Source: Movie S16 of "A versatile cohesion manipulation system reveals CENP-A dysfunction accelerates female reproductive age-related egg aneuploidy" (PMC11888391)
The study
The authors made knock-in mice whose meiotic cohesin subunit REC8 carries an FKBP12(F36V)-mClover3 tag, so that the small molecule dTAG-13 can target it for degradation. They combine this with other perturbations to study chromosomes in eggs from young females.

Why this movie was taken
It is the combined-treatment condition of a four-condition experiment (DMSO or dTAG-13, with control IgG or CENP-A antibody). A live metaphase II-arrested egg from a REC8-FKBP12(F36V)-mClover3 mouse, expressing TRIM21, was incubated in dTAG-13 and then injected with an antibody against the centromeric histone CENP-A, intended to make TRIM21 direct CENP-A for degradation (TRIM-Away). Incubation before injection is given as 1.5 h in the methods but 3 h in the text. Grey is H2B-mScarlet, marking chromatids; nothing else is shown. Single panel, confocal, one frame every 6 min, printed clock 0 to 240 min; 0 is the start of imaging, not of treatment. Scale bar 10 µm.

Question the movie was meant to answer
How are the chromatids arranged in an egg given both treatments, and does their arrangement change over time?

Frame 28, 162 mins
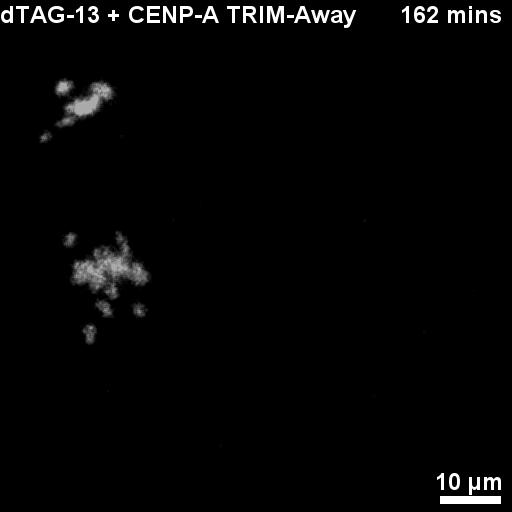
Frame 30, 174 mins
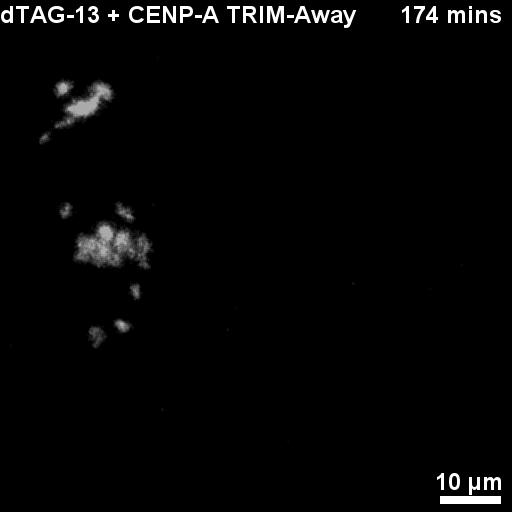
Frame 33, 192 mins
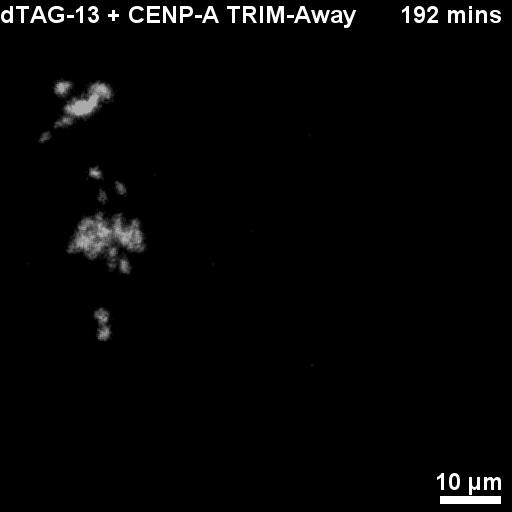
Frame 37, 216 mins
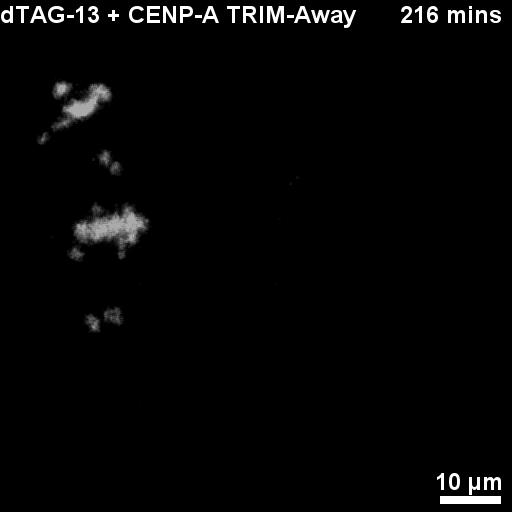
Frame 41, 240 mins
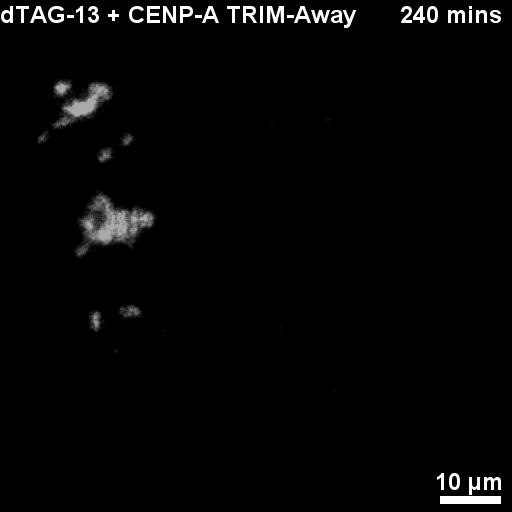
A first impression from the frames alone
The egg given both treatments scatters more chromatids than either single-treatment companion egg. Seen: up to five detached pieces by 174 min and four outliers at 240 min. The earlier notes record at most one detached piece with dTAG-13 plus control IgG, and an almost intact plate with CENP-A antibody alone. If CENP-A loss mainly removed kinetochore pull, the combination should scatter less, not more. Inference: damaged centromeric chromatin may weaken the remaining sister linkage or the kinetochore platform that protects or orients cohesin, so that modest losses of both add up or synergise. Such a joint weakening would matter for egg aneuploidy. With one egg per condition, unequal REC8 loss is a serious alternative.

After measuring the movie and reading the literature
Double-treated egg scatters more chromatids, as authors report
In the one example movie, a mouse egg with both cohesin and CENP-A targeted scatters more chromatids than one egg of each single treatment, but the paper reports this itself, its published averages look like addition rather than synergy, and two other eggs given only the cohesin drug also scattered widely.

The test that would decide the interpretation, scatter in many eggs matched for residual REC8, cannot be run here: REC8 is not shown and there is one double-treated egg.

A metaphase II egg holds sister chromatids together by centromeric REC8 cohesin. The first reader noticed that the egg given both REC8 degradation and CENP-A antibody threw off more chromatids than the single-treatment eggs, and suggested that the losses add or synergise.

The observation is right for these eggs. In Movie S16 the first clear piece leaves at about 126-138 min, five are detached at 174 min, the count peaks at six and four to five remain at 240 min, out to about 16 um. The same segmentation finds at most one or two small nearby pieces in each of the three companion eggs, and the dTAG-13 plus IgG piece returns to the plate. It holds at three thresholds; drift, saturation and repeated frames do not explain it.

The contrast is weaker than it looks. Two of two other eggs given dTAG-13 without antibody also scatter widely: S6 reaches six to seven pieces, S11 two at 240 min and four to five at 300 min. They come from other experiments, so they are not matched controls, but such scatter does not need CENP-A antibody. The S14 egg also understates its group, for which the paper plots clear scatter.

The paper reports the effect. Its text says the combination scatters more, citing this movie, and Fig. 5D plots it for 16 to 21 eggs per group. Read by eye, 240 min means are 1.14, 1.38, 1.35 and 1.70; addition predicts 1.60 and multiplication 1.65, within error. In Fig. S5A at 120 min the medians are 0, 1, 1 and 2, and about 10 of 21 double-treated eggs have no separated chromatid; my digitised counts do not separate the double group from either single one, and the interaction interval spans zero. The plots therefore fit addition; synergy is neither shown nor excluded. The stated average of 3-4 chromatids does not match this plot, and the published version drops it from this passage while claiming cooperation. Late Fig. 5A panels look 24 min offset from the movie clock.

Mechanism is untested. CENP-A falls only about 30%. CENP-U binding to cohesin in HeLa cells makes weakened centromeric linkage plausible, and REC8-depleted eggs scatter further after actin loss. Unequal residual REC8 and antibody occupancy at the centromere are not excluded.

Verdict: real, but the source paper's own result; nothing biological is left as new.

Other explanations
(1) Egg-to-egg variation or uneven residual REC8 explains most of the S16 versus S15 difference. For: S6 reaches 6-7 objects and S11 4-5 by 300 min with dTAG-13 alone; Fig. S5A has a dTAG-13+IgG egg with 5 chromatids and about 10 of 21 double-treated eggs with none at 120 min. Against: S11 has only 2 at 240 min, fewer than S16; group volume curves in Fig. 5D separate after about 150 min. About 0.6 for this pair of movies, about 0.35 for the group difference; compatible with an additive group effect. S6 and S11 come from other experiments without antibody injection, so they are unmatched. (2) True synergy. For: the authors' wording and the significance marks in Fig. 5D. Against: additive expectation within error; count interaction -0.36, bootstrap interval -1.5 to 0.74. About 0.1. (3) Effect of bound CENP-A antibody plus TRIM21 rather than CENP-A loss; CENP-A falls only about 30%, and IgG does not control for occupancy of the centromere. About 0.2, untested. (4) Imaging artefact (drift, focus, rotation, display scaling): rotation changes plate outline but does not make pieces that can be followed out to 16 um; below 0.02.

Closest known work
Nearest: PMC11888391 (source, opened): same experiment and same claim, with plots. PMC12618256 (Nature Aging version, opened): same data; reports a significantly amplified increase over either single perturbation and says the defects act cooperatively; the sentence about an average of 3-4 chromatids is gone from this passage. What is left as new after these two: no biological effect, only the remark that the plotted means fit addition. PMC9858517 (passages opened): partial Rec8 TRIM-Away gives modest scatter and F-actin loss accelerates it, driven by microtubules; same two-hit design, different second hit. PMC11182772 (passages opened): in HeLa cells inner-kinetochore CENP-U binds cohesin and its loss weakens centromeric cohesion, additive with Sgo1; a candidate mechanism, but mitotic, Scc1 rather than REC8, and not CENP-A.

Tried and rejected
Not possible: per-egg REC8 or CENP-A matching, a second double-treated egg. Rejected: drift, saturation, repeated frames and threshold dependence as causes; hull area as the sole readout (S13 reaches 1.55 times without scatter); scatter as specific to the double treatment (S6, S11). A first digitisation of Fig. S5A gave median 0 for the double group, contradicting the drawn 2; redone with 10 zeros and 6 twos, same conclusion on interaction, but the comparison with DMSO+IgG moved from p 0.07 to 0.04, so that value is fragile. Synergy from plotted means: not supported.

